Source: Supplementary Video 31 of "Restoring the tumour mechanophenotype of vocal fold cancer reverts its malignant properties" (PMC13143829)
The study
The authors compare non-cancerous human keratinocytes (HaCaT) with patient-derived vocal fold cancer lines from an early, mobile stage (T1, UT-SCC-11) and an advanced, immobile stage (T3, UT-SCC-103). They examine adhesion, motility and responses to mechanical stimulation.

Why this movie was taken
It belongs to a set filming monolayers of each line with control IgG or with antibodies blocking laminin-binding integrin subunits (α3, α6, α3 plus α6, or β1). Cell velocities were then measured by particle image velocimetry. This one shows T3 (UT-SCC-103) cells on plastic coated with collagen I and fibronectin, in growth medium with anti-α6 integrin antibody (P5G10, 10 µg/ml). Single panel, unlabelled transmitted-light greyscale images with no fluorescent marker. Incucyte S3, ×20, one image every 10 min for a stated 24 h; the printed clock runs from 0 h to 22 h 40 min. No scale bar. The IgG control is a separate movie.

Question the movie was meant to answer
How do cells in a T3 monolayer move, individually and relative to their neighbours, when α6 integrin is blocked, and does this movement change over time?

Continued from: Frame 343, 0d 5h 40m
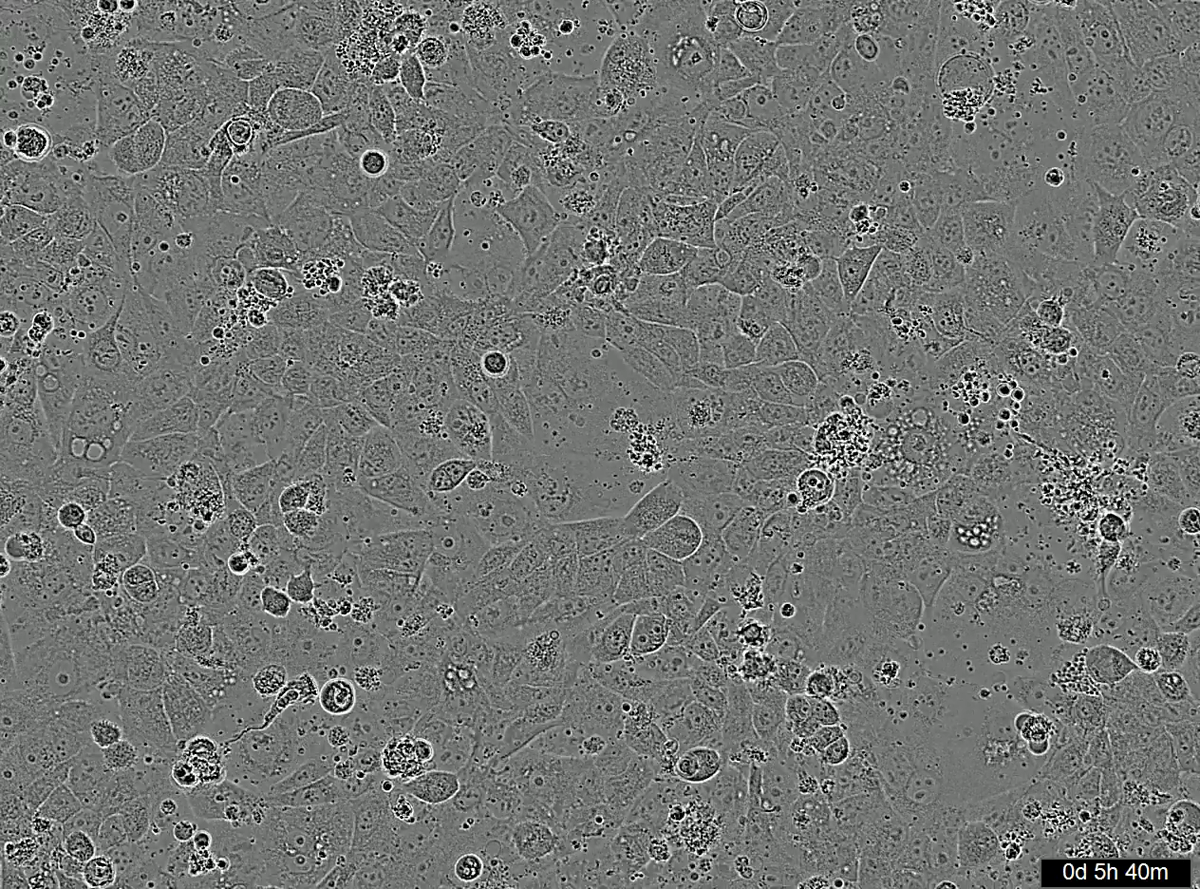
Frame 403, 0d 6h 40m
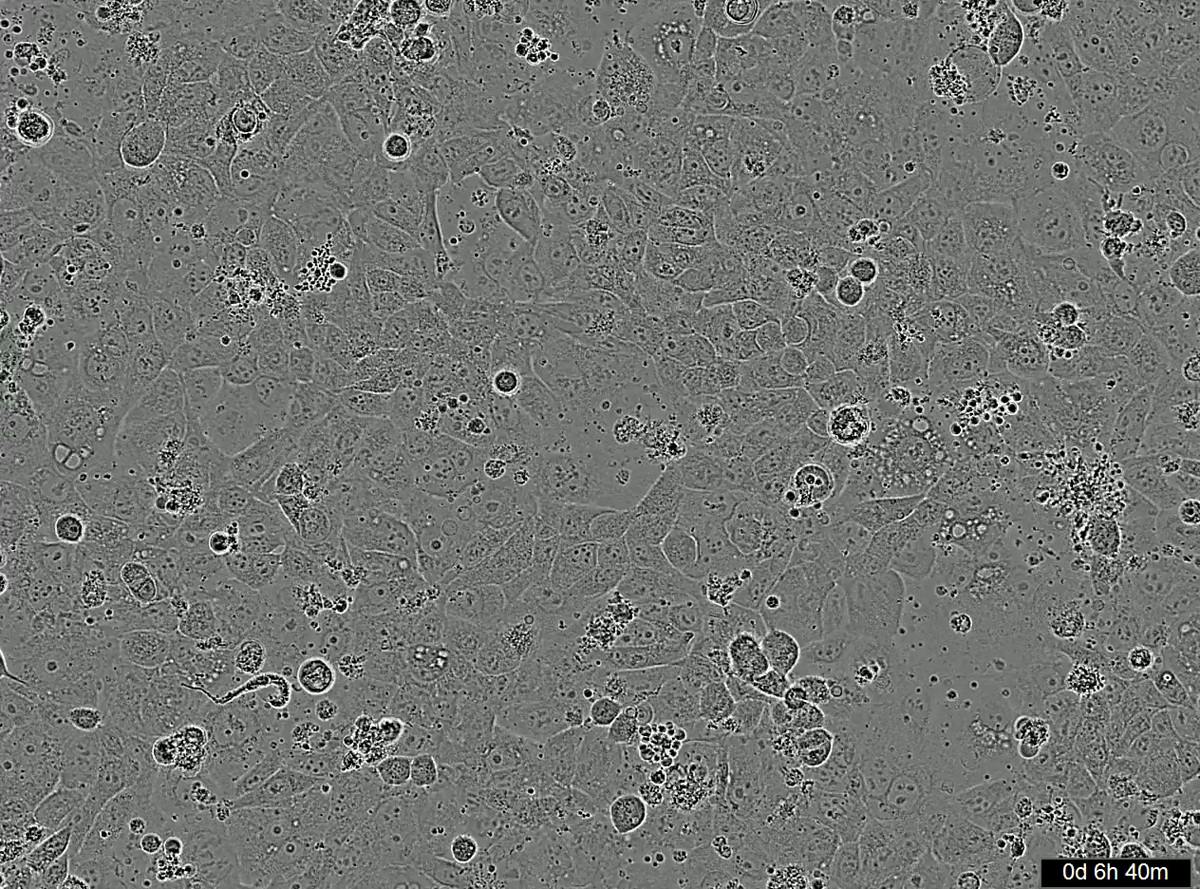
Blebbing now proves compatible with successful division in several T3 cells while α6 is blocked. The rough bodies noted at 5h 40m became two smooth spheres by 5h 50m, and the mid-sheet sphere's two rough bodies smoothed and had flattened into the sheet by about 6h 20m; both outcomes favour division with transient blebs over death. Less violently, a thick polygonal cell beside the smooth mid-sheet area cleaved by 5h 50m and its daughters flattened within about 20 min, and a contracted cell farther toward the upper right had become two daughters by 6h 20m.

Three more cells, near the upper right, in the mid-sheet and in the lower sheet, stayed rounded for roughly 20–50 min, then abruptly became blebbed clusters by 6h 40m. Each could be in a blebbing division, dying in mitosis or apoptotic, and one frame cannot separate these.

Below the heavily vacuolated cell, the enlarged vesicles shrank and dispersed, so the swelling is at least partly reversible or focus-dependent. Left-side and lower-central cells moved left and upward while lower-right ones moved less, again indicating regional rearrangement.

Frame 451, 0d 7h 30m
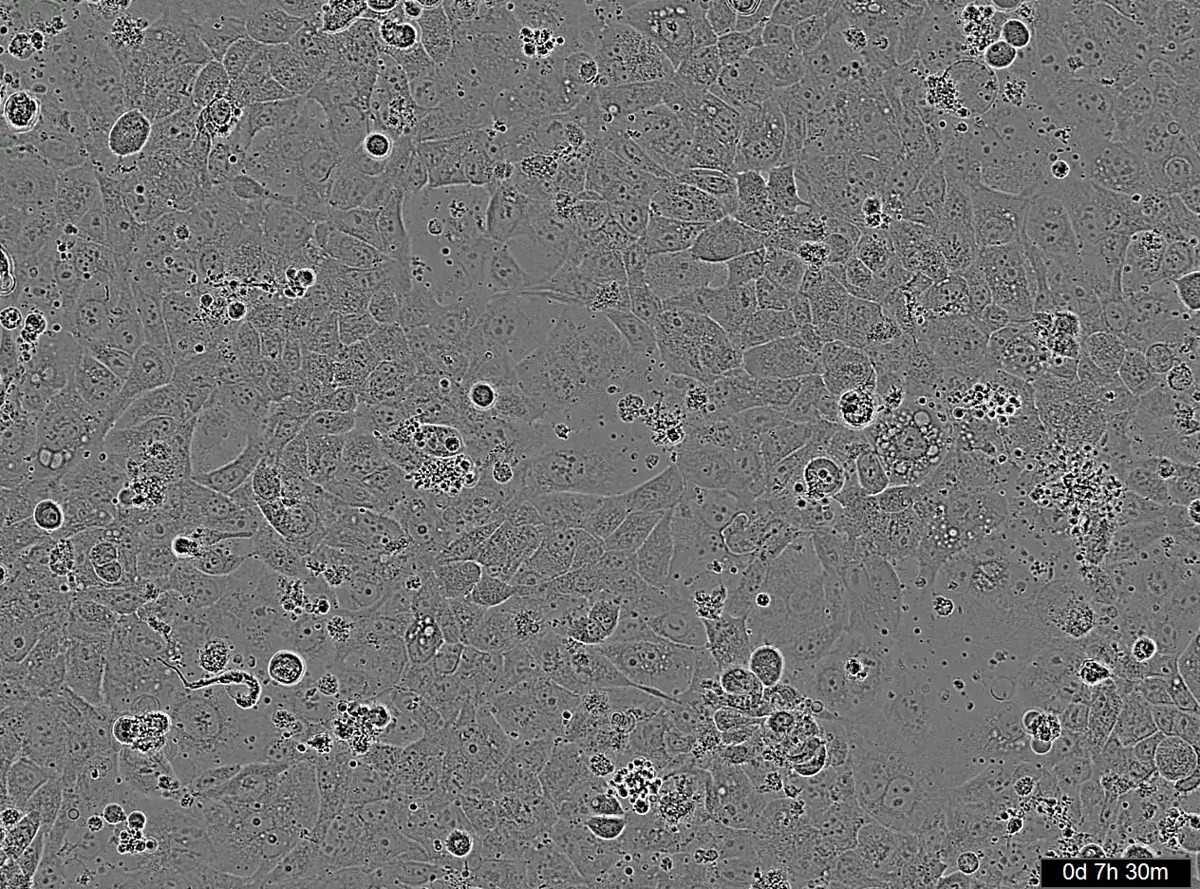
Blebbing ends in division for some T3 cells and in death for others. Of the three cells that blebbed at 6h 40m, the one near the upper right and the one in the mid-sheet were each two compact bodies by 6h 50m, and the former had flattened by about 7h 20m. The lower-sheet one stayed a granular cluster, which favours death. In the left-central sheet a granular, blebbed mass appeared by 7h 0m and persisted, probably also death. Elsewhere the oval cell at the upper right and the large sphere in the lower sheet each became two bodies by about 7h 10m, and the round pair below the tailed body became angular within 10 min and flattened within 30.

The sheet is also stretched locally. Cells on the left moved left, by up to about half a cell width in 50 min, while long-lived cells right of centre stayed put or edged right. Between them a smooth, sharp-edged area widened by about 7h 0m. It contains faint nucleolus-like clusters, so at least part of it is probably very thin, spread cells under tension rather than bare matrix. This is regional divergence, not sheet-wide flow.

The heavily vacuolated cell's vacuoles became more distinct, through swelling, fusion or a focus change; it remains attached.

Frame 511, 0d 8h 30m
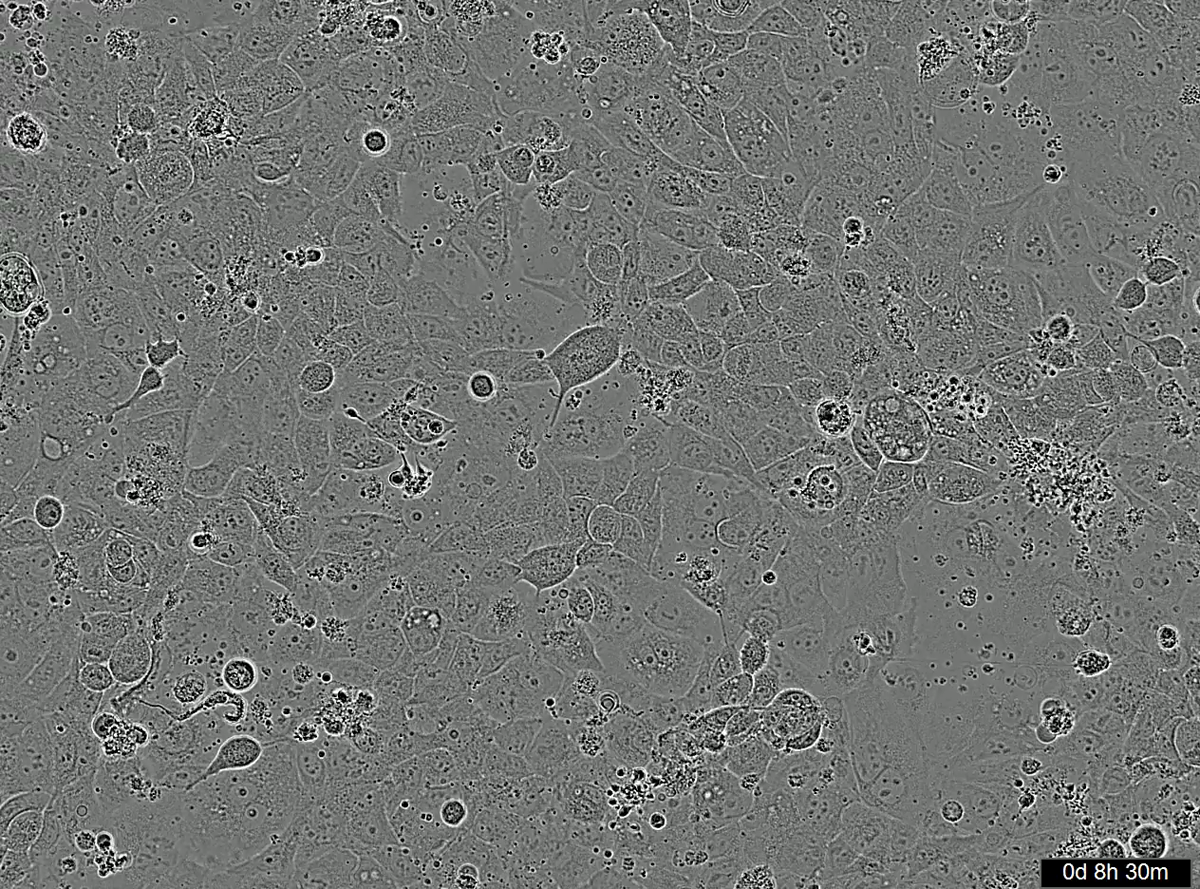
Contraction now dominates in several T3 cells, with release and re-adhesion continuing under α6 blockade. The heavily vacuolated cell pulled in during the hour to a compact, sharply bordered body by 8h 20m, its many vacuoles now fewer and larger, which favours fusion or swelling. It could be entering mitosis, or a stressed or dying state, but it has not blebbed. The vesicle-bearing cell below it also compacted.

A broad, very thin cell that had covered part of the smooth area near the mid-sheet became visible as it drew in between 7h 50m and 8h 20m to a thick body with a long trailing process, so that area was not all open matrix. It stayed tethered, suggesting actomyosin tension outpacing its remaining adhesions; mitotic entry remains possible.

Division continues: the upper-left oval cell stayed round past 8h 0m, blebbed at 8h 10m and was two bodies by 8h 20m, so blebbing again accompanied cleavage. A contracted left-side cell also became two, which were angular and tapered by 8h 30m.

The leftward stream has weakened: some left-side round cells barely moved, while the sphere beside the tailed body still moved left. The movement therefore changes over time as well as by region.

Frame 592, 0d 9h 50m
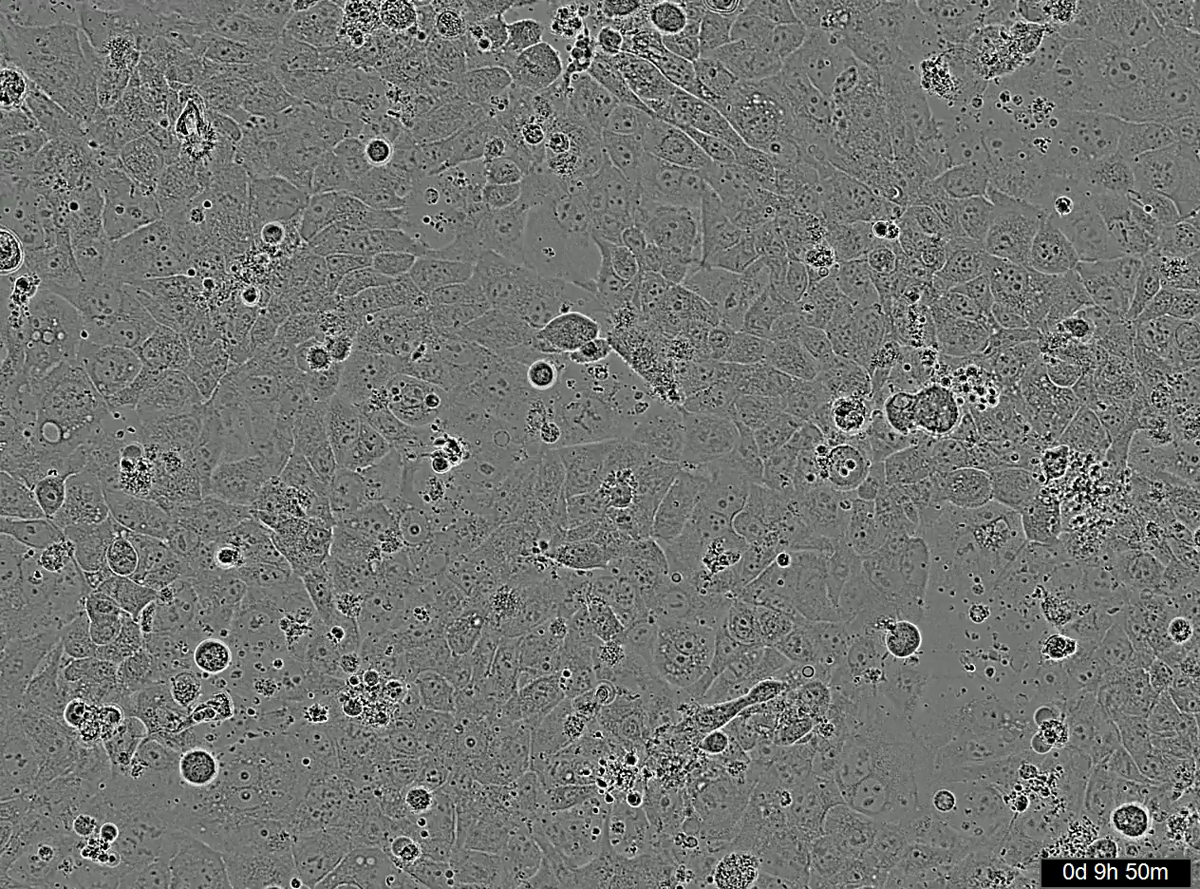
The T3 cells release their grip to divide and then re-attach, even from strongly tapered or vacuolated states, while α6 is blocked. The heavily vacuolated cell rounded through 9h 0m into a coarse sphere by 9h 20m, and was two unequal bodies by 9h 50m. Division fits this well, although its viability is unknown.

The round cell at left-centre split by 9h 20m, and its daughters are now flattening. The lower-left teardrop withdrew its tail by about 9h 0m, but remains an undivided sphere. The upper of the two thick, tapered mid-sheet cells was intact at 9h 10m, broke into rough bodies by 9h 20m, and by 9h 30m was one smooth and one elongating body beside debris that had lain there for hours; blebbing division is the best fit. The lower one also broke up by 9h 20m and left an angular body with fresh granules, so division and partial death both remain possible.

The free sphere beside the upper of these jumped right by most of a cell width in the single step from 9h 10m to 9h 20m in which that cell broke up, probably dragged as its tethers were released or pulled. Lower-left spheres moved left and upper-left cells upward. Single cells letting go can thus move their neighbours, which favours local traction over sheet-wide flow.

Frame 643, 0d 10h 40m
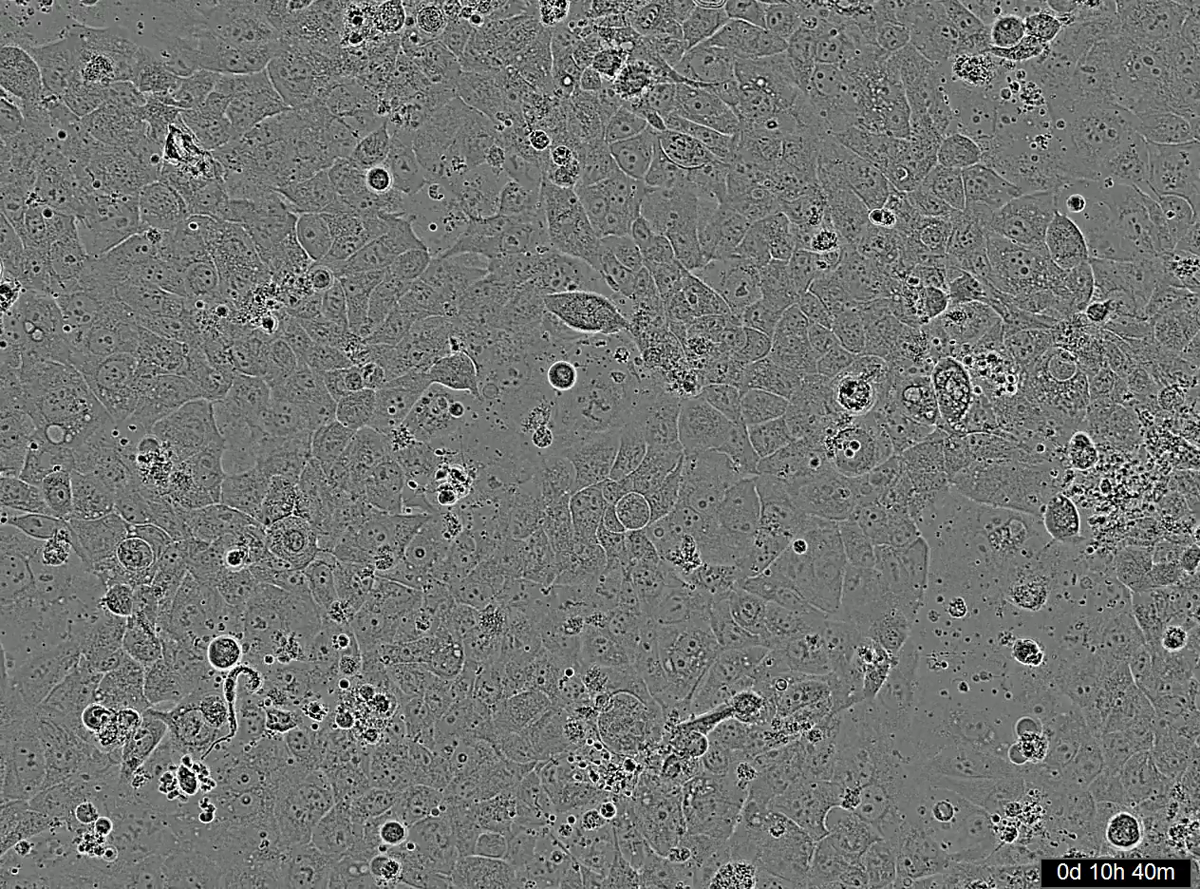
The T3 cells can rebuild adhesion after blebbing or unequal division, so with α6 blocked, several survive contraction while others do not. The two bodies from the heavily vacuolated cell looked ragged at 10h 0m, then smoothed by 10h 20m; the smaller is now flattening while the larger stays a vacuole-rich oval. Both persist, which strengthens division over dying. The mid-sheet body near the smooth area has likewise tapered at both ends and is flattening, so it has regained anchorage. A sphere at the lower right split by 10h 0m, and its daughters had tapered and largely flattened by 10h 40m.

By contrast, a large lower-left sphere broke into a blebbed cluster by 10h 10m and has not re-spread, probably death. Above it, the long-dead tailed body, bunched up since about 8h 40m, was drawn out again into a curled strand by 10h 10m; it is probably being pulled by the cells it still clings to, so it reports their movement rather than its own.

Several left-side round cells now edge right, against their earlier leftward drift, while lower-left bodies barely move. Local direction therefore changes with time.

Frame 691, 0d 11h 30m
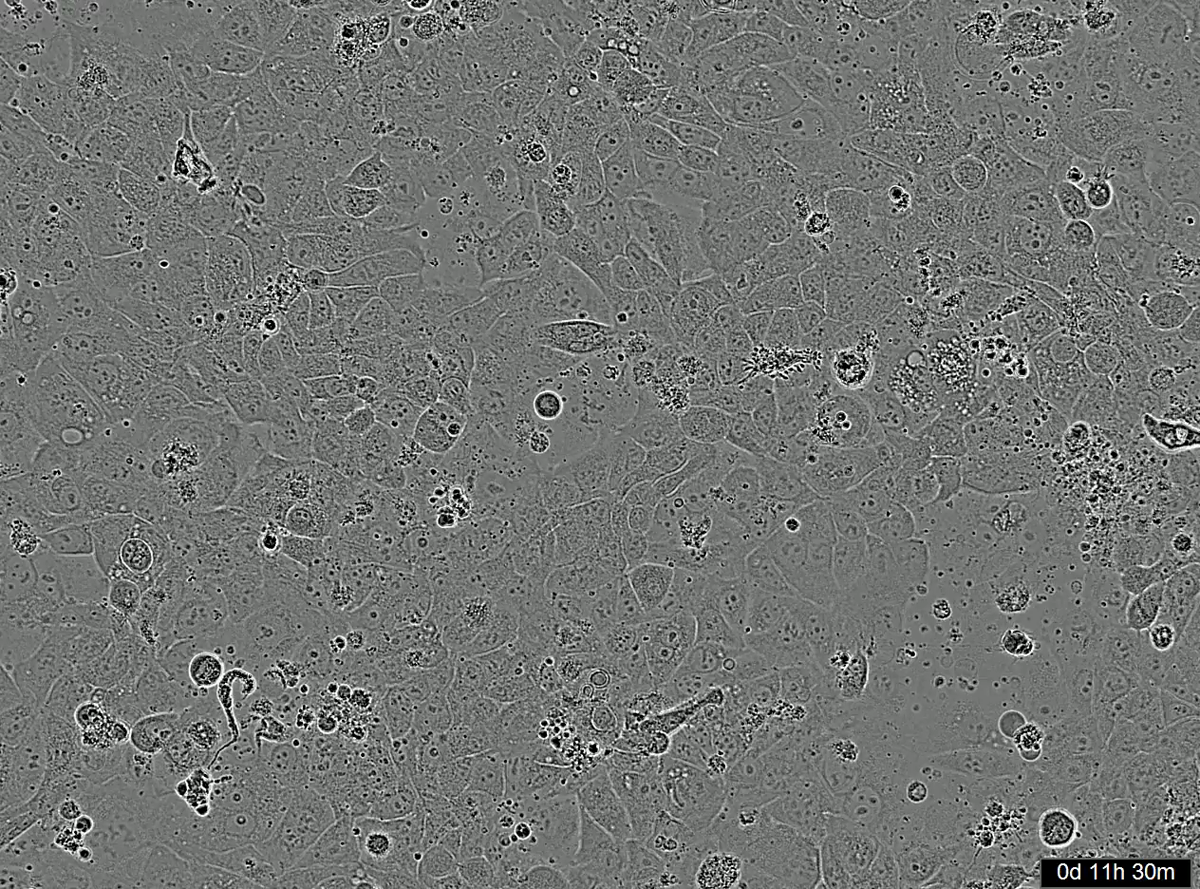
The T3 cells are still completing the contraction, division and re-adhesion cycle while α6 is blocked. Left of the mid-sheet gap, a tapered cell became two compact bodies by 11h 0m, and both had largely flattened by 11h 30m. Farther toward the lower left, a compact cell bulged and blebbed at 11h 0m, but two smooth, spreading cells occupied its place by 11h 10m. Transient blebbing during division, when cortical tension is high, fits better than apoptosis. The larger vacuole-rich oval has opened into a broad, vesicle-filled cell, so it regained adhesion; longer-term viability remains unknown.

The gap-side tapered body has not fully spread and remains a sharply bordered spindle. A granular, elongated mass appeared right of centre by 11h 0m and persisted, possibly remains of a dead cell.

Mid-sheet landmarks drifted steadily downward, roughly half a cell width, while several lower-right cells barely moved. A large sphere there wandered in larger, irregular steps, suggesting weak anchorage rather than collective migration.

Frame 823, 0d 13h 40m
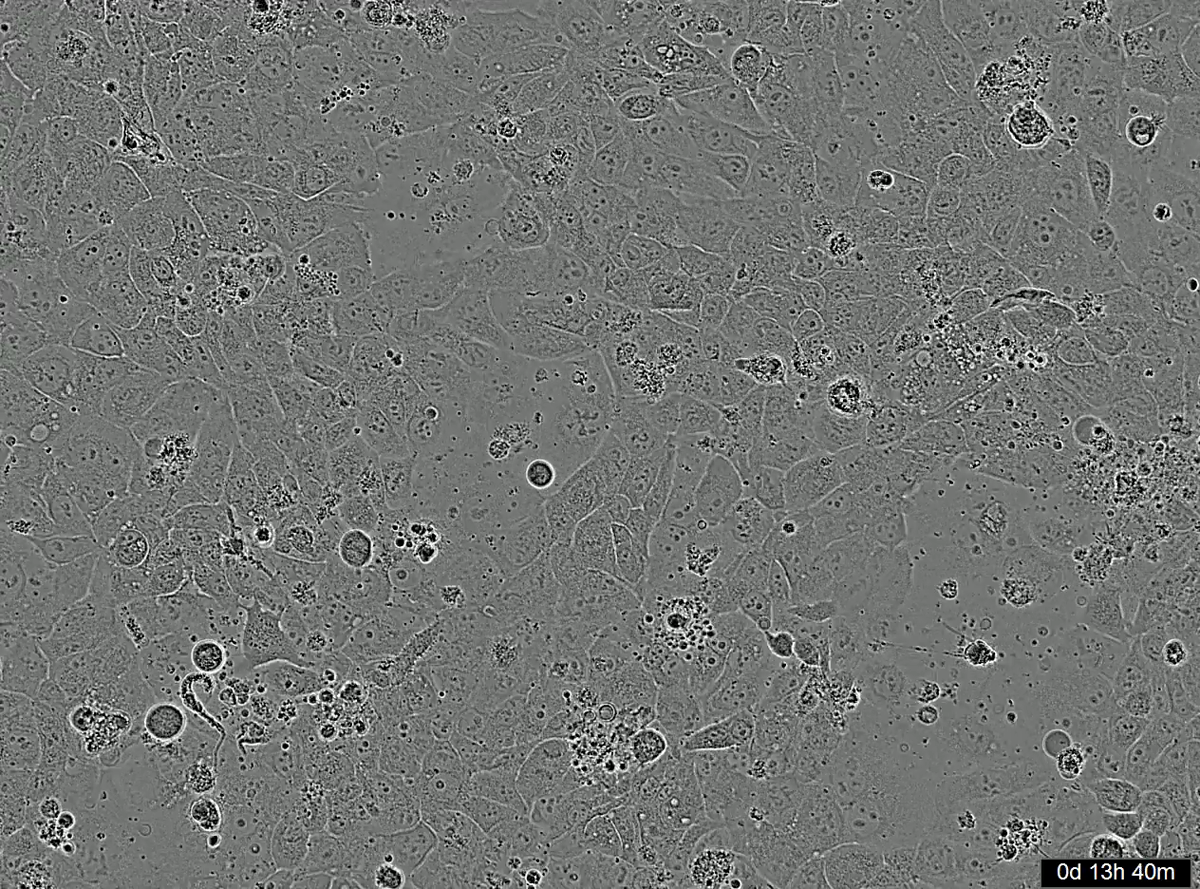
The T3 sheet is diverging locally while its cells still round and re-spread under α6 blockade. The upper-left cells, with a crumpled body riding on them, moved left and finally upward by about a cell width, whereas the free sphere and mid-sheet neighbours shifted downward by more than one cell width. Between them a smooth area in the upper-middle sheet enlarged, notably by 12h 50m, so opposing traction either exceeded cell-cell cohesion there or drew cells out very thin; texture alone cannot tell these apart.

In the lower central sheet, an angular cell rounded by 11h 50m, stayed spherical at 12h 10m, then broke into a lasting ring of blebs by 12h 30m. Apoptosis or death in mitosis would both fit, and the persistence argues against a blebbing division. Near the upper right, a granular cell drew in by 12h 30m, leaving radiating retraction fibres that show residual matrix anchorage, and was a sphere by 13h 20m. It has not divided.

Right of centre, two compact cells seen at 13h 20m were flattening by 13h 40m. The granular mass from 11h 0m became a sharp spindle by 11h 50m, so it was more likely a contracting cell than loose remains.

